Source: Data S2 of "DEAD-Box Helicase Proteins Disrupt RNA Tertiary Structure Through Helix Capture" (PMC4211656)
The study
The authors use single-molecule FRET to ask how the Neurospora DEAD-box protein CYT-19 acts on the P1 helix of the Tetrahymena thermophila group I intron ribozyme. There are no cells: purified ribozymes are tethered to a passivated slide and imaged by total internal reflection fluorescence.

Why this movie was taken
It is a representative raw recording, with an 11-bp P1 helix, 1 µM CYT-19 and 2 mM ATP-Mg2+. Cy3 is on the substrate strand of P1, Cy5 on the tether strand. P1 docked in the ribozyme core gives high energy transfer from Cy3 to Cy5; undocked P1 gives low transfer. Loss of all fluorescence can mean release of the Cy3 strand or Cy3 bleaching. Dichroic mirrors send the "green" and "red" images to the two halves of one camera; the paper does not say which half is which. Green laser (532 nm) for the first ~12 s, red laser (637 nm) from ~17 s, to colocalize Cy3 with Cy5. Frames in the study were 40 or 100 ms; which applies here is not stated. No scale given.

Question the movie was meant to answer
How does the fluorescence of single dye-labeled ribozymes behave over time with CYT-19 and ATP, and under each laser?

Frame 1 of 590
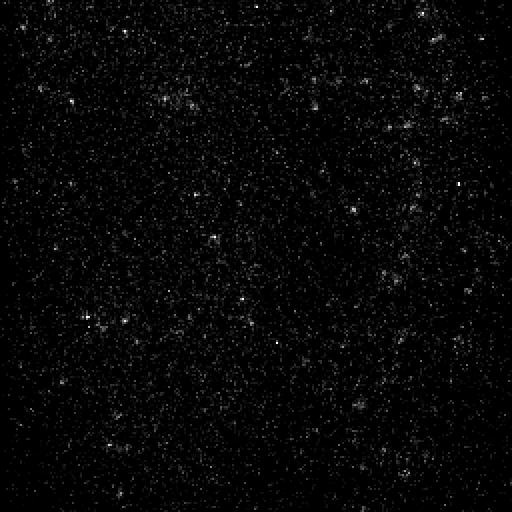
The system is a folded RNA enzyme meeting a protein that can take RNA structure apart. In the Tetrahymena ribozyme, the substrate strand pairs with the ribozyme's guide sequence to form the P1 helix, which docks into the core through tertiary contacts and can undock while staying attached. CYT-19, like other DEAD-box proteins, binds RNA and uses ATP to separate short helices locally rather than travelling along them. It could act on P1 by disturbing the docked helix or by catching it when it undocks by itself, and it could then unwind it and release the Cy3 strand. CYT-19 carries no dye, so only its effects on P1 can be seen.

At the start, under 532 nm light, scattered faint spots about the size of single tethered ribozymes stand above the noise in both halves of the camera. Cy3-carrying P1 helices are therefore probably already in place, and spots in the acceptor half would be docked molecules passing energy to Cy5. The more diffuse haze in one half may be Cy3-channel background, but this frame cannot assign the halves. Nor can it show docking, undocking or CYT-19 action, which require paired intensities followed over time.

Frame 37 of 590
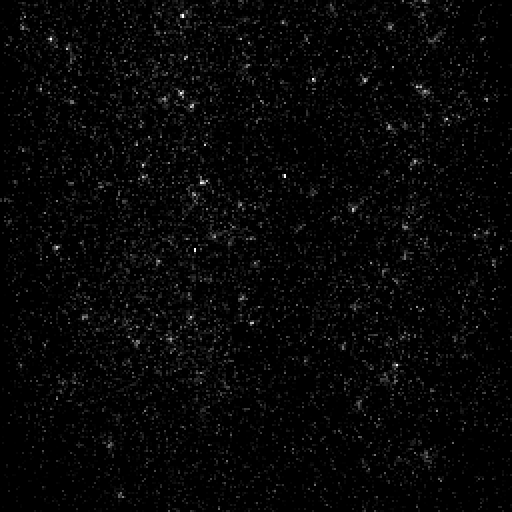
High-transfer ribozymes begin to lose their acceptor light one molecule at a time, while the Cy3-carrying population largely stays. Of 87 ribozymes that can be matched between the halves, about 55 shine in the less hazy half at first and about 42 at the end, while those shining in the hazier half rise from about 24 to 34. In several molecules the light leaves the less hazy half and appears at the partner position in the other within about one frame, and always in that direction. Transfer from Cy3 to Cy5 has stopped in them, so the hazier half is probably the Cy3 half.

P1 may have undocked, perhaps then caught by CYT-19, or Cy5 may have stopped working; a step that does not reverse fits dye loss at least as well. Most spots recur at fixed positions, as tethered RNAs should, which argues against rapid, field-wide release of the Cy3 strands. Unwinding of single molecules is a chance event, and an 11-bp helix probably often survives encounters with the protein. Isolated bright points seen once are probably noise.

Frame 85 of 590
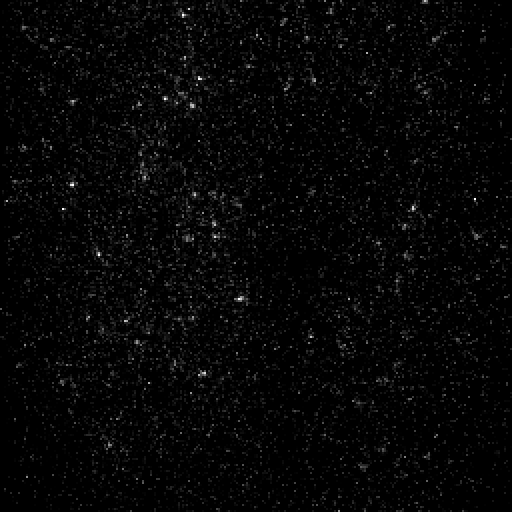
Individual ribozymes keep changing state one at a time, nearly always from high transfer to low. High-transfer molecules fall from about 42 to 35 of those that can be matched, while Cy3-bright ones stay near 35, as gains from these switches offset losses. One molecule in the half with more haze is barely detectable at the start, then brightens and stays; its partner at the matching position dims at the same moment. Transfer in this ribozyme stopped within a frame or two. Undocking of P1 would do this, and so would bleaching of Cy5, which better explains a change that does not reverse.

Other molecules lose their light in both halves. One high-transfer ribozyme goes dark with no rise in Cy3, and several Cy3-bright ones also disappear, some only briefly. CYT-19 may have unwound these P1 helices and released the Cy3 strand, but Cy3 bleaching would look the same and brief losses are probably blinking. One ribozyme drops to roughly half transfer near the end of the interval, a level that needs a working Cy5 and so fits an undocked P1 better. Such unsynchronized changes do not show that CYT-19 caused them.

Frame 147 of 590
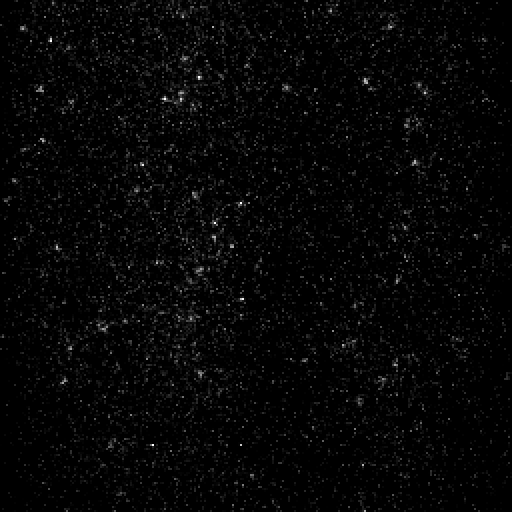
The ribozymes continue to change one molecule at a time, and acceptor light keeps thinning while Cy3 light does not. High-transfer molecules fall from about 35 to 25 of those that can be matched, and Cy3-bright ones stay near 38. Two clear cases show the acceptor signal collapsing and Cy3 jumping to full brightness at the matching position within one frame, then staying there. Almost no acceptor light remains, so Cy5 probably stopped working in them; undocking with complete loss of transfer is the alternative.

A different ribozyme behaves reversibly. It had fallen to roughly half transfer, with light in both halves, and after about 1.7 s returns to high transfer, which dye bleaching cannot do. P1 undocking and docking again would fit, although a Cy5 dark state or reduced state is possible.

Two high-transfer ribozymes go dark without any lasting Cy3 signal, and some Cy3-bright ones disappear. CYT-19 may have freed those Cy3 strands, but Cy3 bleaching is equally possible. Any release therefore remains gradual and unsynchronized, as expected if each 11-bp helix usually survives its encounters with the protein.

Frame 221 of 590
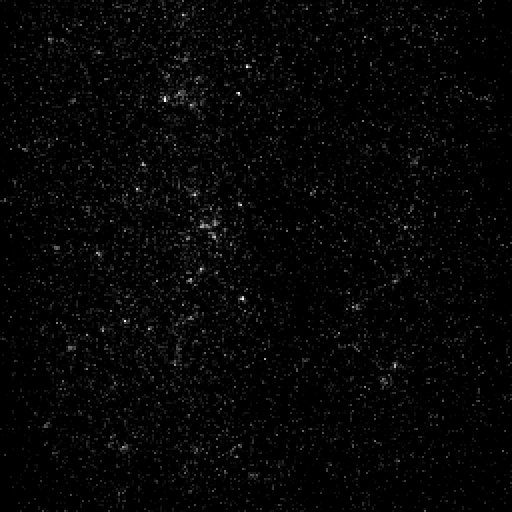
The tethered ribozymes behave as independent molecules, and the balance keeps moving from acceptor light to Cy3 light. High-transfer molecules fall from about 25 to 15 of those that can be matched, and Cy3-bright ones rise from about 38 to 46. In the hazier half a close pair stays lit throughout, while several RNAs become visible just as their partners in the other half dim. Those P1 helices kept their Cy3 strands but stopped passing energy to Cy5, by undocking or because Cy5 was lost.

One ribozyme dips to low transfer for about 0.3 s and recovers, which fits a brief undocking, or a Cy5 blink. Two bright high-transfer ribozymes go dark about midway, each within a frame and without a rise in Cy3. CYT-19 may have freed those Cy3 strands, or Cy3 may have bleached; loss of Cy5 alone would have lit up the donor.

The spots persist without a dark gap or abrupt field-wide change, which favours 40 ms frames, so Cy3 is probably still being excited and about 9 s have passed since the start. About half of the matched ribozymes still show a Cy3 strand at low transfer, so most strands that stop transferring are not released at once.

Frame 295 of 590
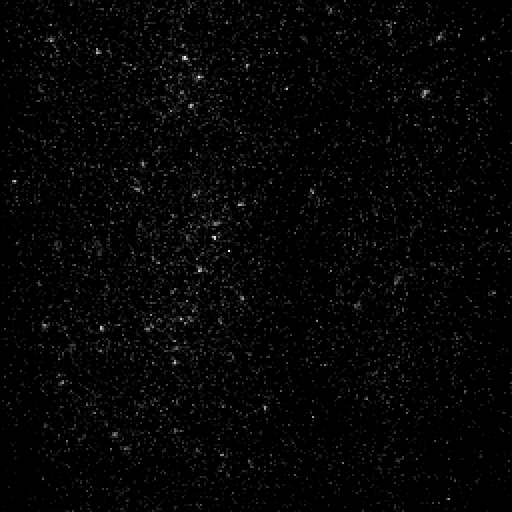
Ribozymes go on changing one by one, and few high-transfer molecules remain. They fall from about 15 to 12 of those that can be matched, and Cy3-bright ones from about 46 to 40, so losses of Cy3 now exceed gains. In the hazier half, one member of a close pair disappears while its neighbour stays. CYT-19 may have freed that Cy3 strand, but bleaching would look the same and becomes likelier as illumination adds up. Two high-transfer ribozymes also go dark without any rise in Cy3, by release or Cy3 bleaching.

One ribozyme changes the other way. After about 9.6 s with bright Cy3 and weak acceptor light, Cy3 falls and the acceptor rises at the matching position within about two frames, and high transfer lasts to the end of the interval. Its Cy5 cannot have been bleached, and its weak but steady transfer in between fits an undocked P1 that docked again. A long Cy5 dark state or interference from a close neighbour cannot be excluded.

At 40 ms per frame about 12 s have now passed. Some P1 helices therefore probably resist release for many seconds, perhaps partly because docking shelters them from CYT-19.

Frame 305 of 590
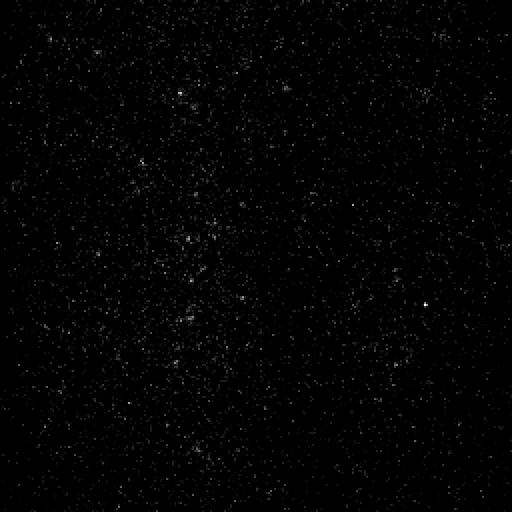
The ribozymes have probably not changed state together; they are losing their excitation light. Until the frame before the last, many tethered RNAs recur at their usual places in both halves, including a close pair in the hazier half. Then spots and background haze fall together to roughly half across both halves within a single frame. CYT-19 frees strands one molecule at a time, so it would not dim the whole field at once, and neither release nor Cy3 bleaching would be expected to remove so much haze so abruptly. A docking change would move light from one half to the other rather than lower both.

At 40 ms per frame this falls at about 12 s, when the 532 nm laser is due to go off, which strengthens the earlier timing estimate. Faint spots remain at several known positions, perhaps because this frame was only partly exposed. Those P1 helices therefore probably still hold their Cy3 strands, and CYT-19 could keep acting on them unseen in the dark.

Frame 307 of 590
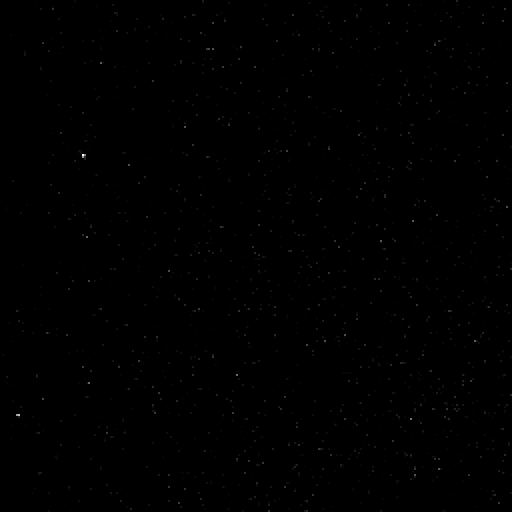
The ribozymes have gone dark because nothing is exciting their dyes, so P1 can no longer be followed. Every recurring spot and the haze are gone from both halves within a single frame, and even strong brightening brings back none of the known RNAs. This completes the dimming at about 12 s and supports the idea that the previous frame was only partly exposed as the 532 nm laser went off. The few compact bright points now present each appear in one frame only, at places with no known RNA, so they are probably detector events rather than molecules.

Nothing here suggests that the P1 helices came apart. The ribozymes should still be on their tethers, with P1 docking and undocking and CYT-19 still able to use ATP and free strands, while light-driven bleaching of Cy3 pauses. Any strand released now would go unseen, and the red laser, exciting Cy5 on the tether strand, would locate ribozymes without showing directly whether P1 is intact.

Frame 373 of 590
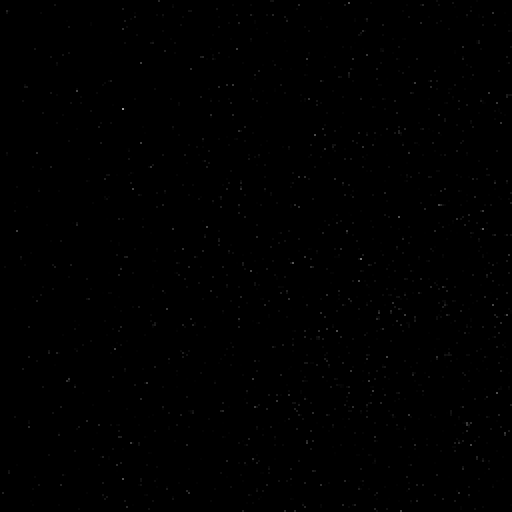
The ribozymes stay unreadable because neither dye is being excited, so the frames do not show whether P1 is docked, undocked or gone. None of the known RNAs reappears in either half, and the specks that remain change position from frame to frame, as camera noise does. At 40 ms per frame this is about 12 to 15 s, within the planned gap between the lasers, and the continued darkness supports that timing.

One very bright, haloed burst appears midway in a single sampled frame, far brighter than any single ribozyme here and at a time without excitation. It is probably a particle hit on the detector, not an RNA or a CYT-19 event.

CYT-19 probably still has ATP to use, since 2 mM is a large supply for so few seconds, so some Cy3 strands may be leaving unseen. When the red laser comes on, Cy5 should show which tether strands remain, but the strands lost in this gap will not be counted.

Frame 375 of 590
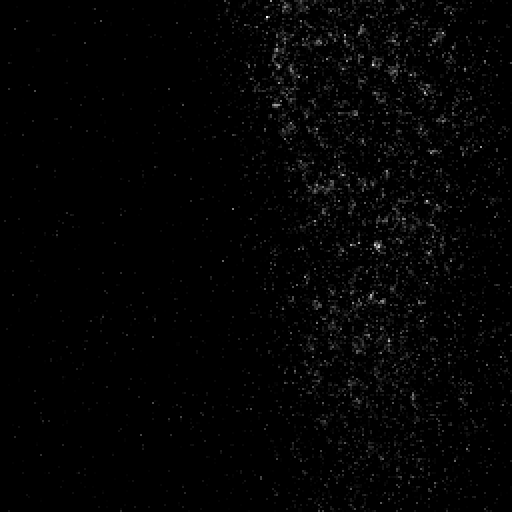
The tethered ribozymes are being lit again, now through the Cy5 on their tether strands rather than the Cy3 on P1. Both halves stay dark for one more frame, then haze and many small clusters appear in one half only, within a single frame, while the other stays dark. This fits the 637 nm laser, which excites Cy5 directly but hardly excites Cy3, so the lit half should be the acceptor (Cy5) half and the dark one the Cy3 half. Earlier light in this half was probably mostly transfer within docked P1, plus some Cy3 leak.

The sudden return cannot mean that P1 docked everywhere at once, because Cy5 glows under red light whether P1 is docked, undocked or unwound by CYT-19. The brighter clusters are probably single tether strands, but one frame cannot separate them all from haze.

At 40 ms this is about 15 s, earlier than the stated ~17 s, so the frame timing is less secure than earlier notes implied.

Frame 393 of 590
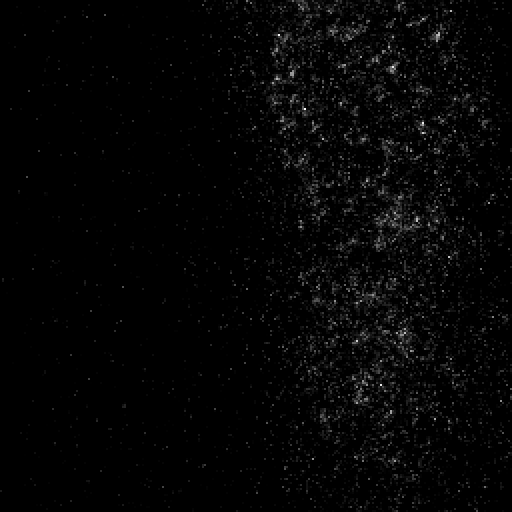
The ribozymes stay fixed to the surface by their Cy5-labelled tether strands, so their positions can be read again although the state of P1 cannot. More than 200 separate Cy5 spots can be found soon after the red light comes on. One bright spot recurs at the same place at every sampled time, and another in nearly all of them, as single tethered strands should. The spots then spread into broader patches toward the end of the interval while total Cy5 light stays about the same, so the image is losing focus rather than the RNAs clustering.

The Cy5 half brightens by about a third just after the lamp-like onset, across many positions together, so the first red-lit frame was probably only partly exposed; CYT-19 acting on separate RNAs would not do that. The Cy3 half stays dark, strengthening the channel assignment.

One small cluster fades at the last two time points, but the blur makes this weak evidence for Cy5 bleaching or strand loss. In under a second at 40 ms per frame, no general loss of tether strands appears. P1 may keep docking, undocking or being unwound by CYT-19 unseen.

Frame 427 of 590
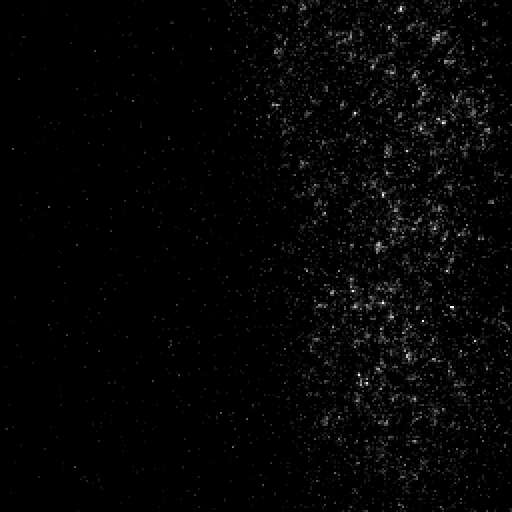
The tethered ribozymes probably did not change; their Cy5 labels came back into focus. The acceptor half starts as blurred patches, and before the middle of the interval these give way to compact points at the known places, including in the crowded central region. Total Cy5 light also dips by roughly a fifth across the half for about five frames during this change and then recovers, so the dip is an optical disturbance and not loss of strands. CYT-19 acts on RNAs one at a time and would neither sharpen nor dim separate molecules together.

More than 200 separate Cy5 spots can be told apart once focus returns, about as many as just after the red light came on. One bright spot keeps its place throughout, and another, at the edge of the central patch, is much clearer at the end than at the start, as expected for fixed tether strands. Other points vary from frame to frame, so no single loss can be called bleaching or detachment. Over about 1.4 s at 40 ms per frame, most tether strands seem to stay. The Cy3 half remains dark, so P1 docking and unwinding are still unreadable.

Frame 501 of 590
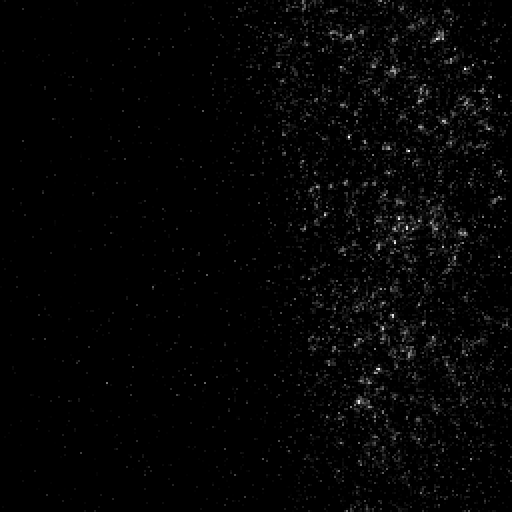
Most ribozymes probably stay on the slide by their Cy5-labelled tether strands, with only a few changing signal individually. Cy5 spots in the acceptor half return at the same places throughout, and about nine in ten of those present around one second into the interval are still there at the end, with hardly any new ones. One that was faint at the start is clear at most later times, perhaps as Cy5 left a dark state. Overall Cy5 light falls by about a tenth, and the crowded centre and the strands below it weaken to the same extent. Scattered Cy5 bleaching is the likeliest cause; detachment of a few strands would look the same.

A further 3 s of red light at 40 ms per frame therefore brings no abrupt general loss of tether strands, as expected if CYT-19 acts mainly on P1 and leaves the tether duplex in place. The Cy3 half stays dark, so P1 docking and unwinding remain hidden. The spots stay sharp now, so the patchy centre mostly reflects strands lying close together and photon noise.

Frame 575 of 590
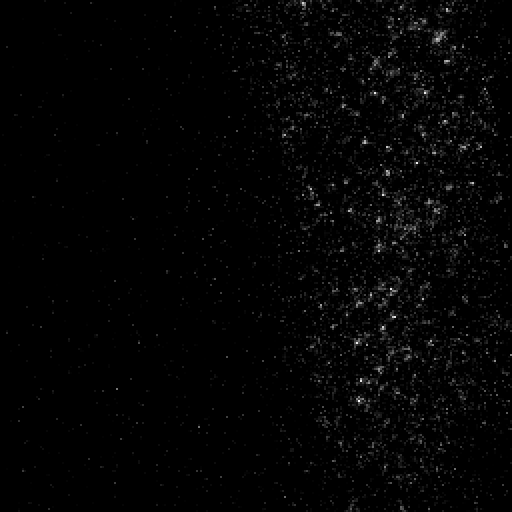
The ribozyme population shows only slow, scattered loss of Cy5: about nine in ten Cy5 spots seen at the start of the interval remain, almost none appear, and overall Cy5 light falls by about a tenth. One spot near the edge of the acceptor half and another well below the crowded centre keep their places, fitting fixed RNAs. A spot beside the central patch weakens, becomes visible again and weakens once more, so its first fading was not loss of the strand; blinking or photon noise could explain it. Such a gradual fall fits Cy5 bleaching better than strands being stripped off.

At 40 ms per frame the tethers have now had about 8 s of red light. The surviving Cy5 shows which molecules have a working acceptor. All ten ribozymes that kept high transfer through the green light within the red-lit area show Cy5 here. None of the 17 that gave only Cy3 light from the start does, and most that switched from acceptor to Cy3 light also lack it, so their low transfer probably reflects missing or bleached Cy5 and not undocked P1. Six of the seven that lost acceptor light without a lasting Cy3 signal keep Cy5, so they lost Cy3 itself, by strand release or bleaching. The Cy3 half stays dark, leaving P1 unseen.

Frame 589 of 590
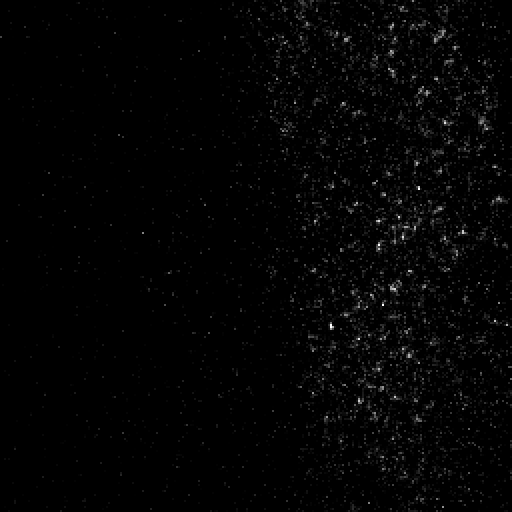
The ribozyme population shows no visible change over these last frames, about half a second at 40 ms each: most of its Cy5-labelled tether strands probably remain on the slide, since about 96% of the spots just before this interval are found again during it. A Cy5 spot near the edge of the acceptor half and another at the border of the crowded centre return at the same places at most time points, as fixed RNAs should. A third, below the centre, is weaker at the end, but no more than its usual flicker. A sharp point in the final frame was absent before, so it is probably noise rather than a new molecule.

The Cy3 half stays dark under red light apart from a single-frame speck, so the movie ends without showing how many P1 helices CYT-19 has unwound. A surviving Cy5 argues against acceptor bleaching only for the molecule that carries it, and most ribozymes that ended the green phase with Cy3 light alone have no Cy5 at their positions. Where Cy5 does survive it could still have blinked during the green phase, so low transfer suggests undocked P1 only if it persists at a steady level or reverses.

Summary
In the Tetrahymena ribozyme, P1 docks into the core and undocks; CYT-19 uses ATP to open short helices and could release P1's Cy3 strand. Other work suggests that it captures helices exposed when tertiary contacts open by themselves (PMC7948464). CYT-19 is unlabelled, so only P1's dyes report on it. From 0 to about 12 s (40 ms per frame), green light showed single molecules in both halves changing independently. Of 87 that could be matched between the halves, high-transfer ones fell from about 55 to 12, while Cy3-bright ones rose from about 24 to a peak near 46 and ended near 40. In many, acceptor light dropped and Cy3 rose in the same frame or two. At frames 305–306 all signal went because the laser stopped. At frame 375 (about 15 s, against a stated ~17 s) red light revealed more than 200 Cy5 spots, which largely persisted to about 23.6 s through a brief loss of focus (about frames 387–405). Most molecules left with Cy3 light alone had no Cy5 there, so the fall in transfer was probably mainly acceptor loss and not undocking. Strictly, persistence shows that tether strands stay; if Cy5 is on the slide-bound strand, a lost ribozyme would go unnoticed.

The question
The movie answers this partly. Under green light, matched spots gave steady levels broken by sharp, unsynchronized steps: high to low transfer with Cy3 rising, loss of all light, Cy3 blinking, and a few returns to high transfer. Both halves darkened together at frames 305–306. Under red light only one half lit (frames 375–590), which identifies it as the Cy5 half and the hazier half as Cy3. Cy5 appeared at all 10 ribozymes in the red-lit area that had kept high transfer and at none of the 17 that had shown only Cy3 light. Most high-to-low steps therefore cannot be read as undocking, and release cannot be told from Cy3 bleaching. Without a recording lacking CYT-19 or ATP, no change can be credited to the protein.

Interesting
1. A few ribozymes dropped from high transfer and came back. One spent about 9.6 s near 0.23 apparent transfer (frames 37–276) and returned; another spent about 1.7 s near 0.44. Bleaching cannot reverse, so P1 may have undocked and redocked. Moderate confidence that the steps are real, low in their cause: Cy5 dark states are possible and the first has a close neighbour. Test with alternating lasers, with and without CYT-19 or ATP.

2. Seven high-transfer ribozymes went dark without a lasting Cy3 signal, and Cy5 later lit at six of them. They lost Cy3 from a high-transfer state, by CYT-19 releasing the strand (perhaps after an undocking too brief to see) or by Cy3 bleaching. Moderate confidence in the loss, low in its cause. Test by varying laser power, and without ATP.

3. Of 204 Cy5 spots in the main red-lit area, only 23 coincided with a molecule followed under green light, and about 9 would by chance. Most tethers may lack a Cy3-labelled P1. High confidence in the mismatch, low in its cause, since Cy3 could have been lost before the recording. Test by imaging both dyes before adding CYT-19.

4. About 86% of tether strands present at frames 441–456 were still seen at the end, with CYT-19 present, so the tether duplex may resist it. Low confidence, because Cy5 may be on the anchored strand. Test with a dye on the ribozyme body.

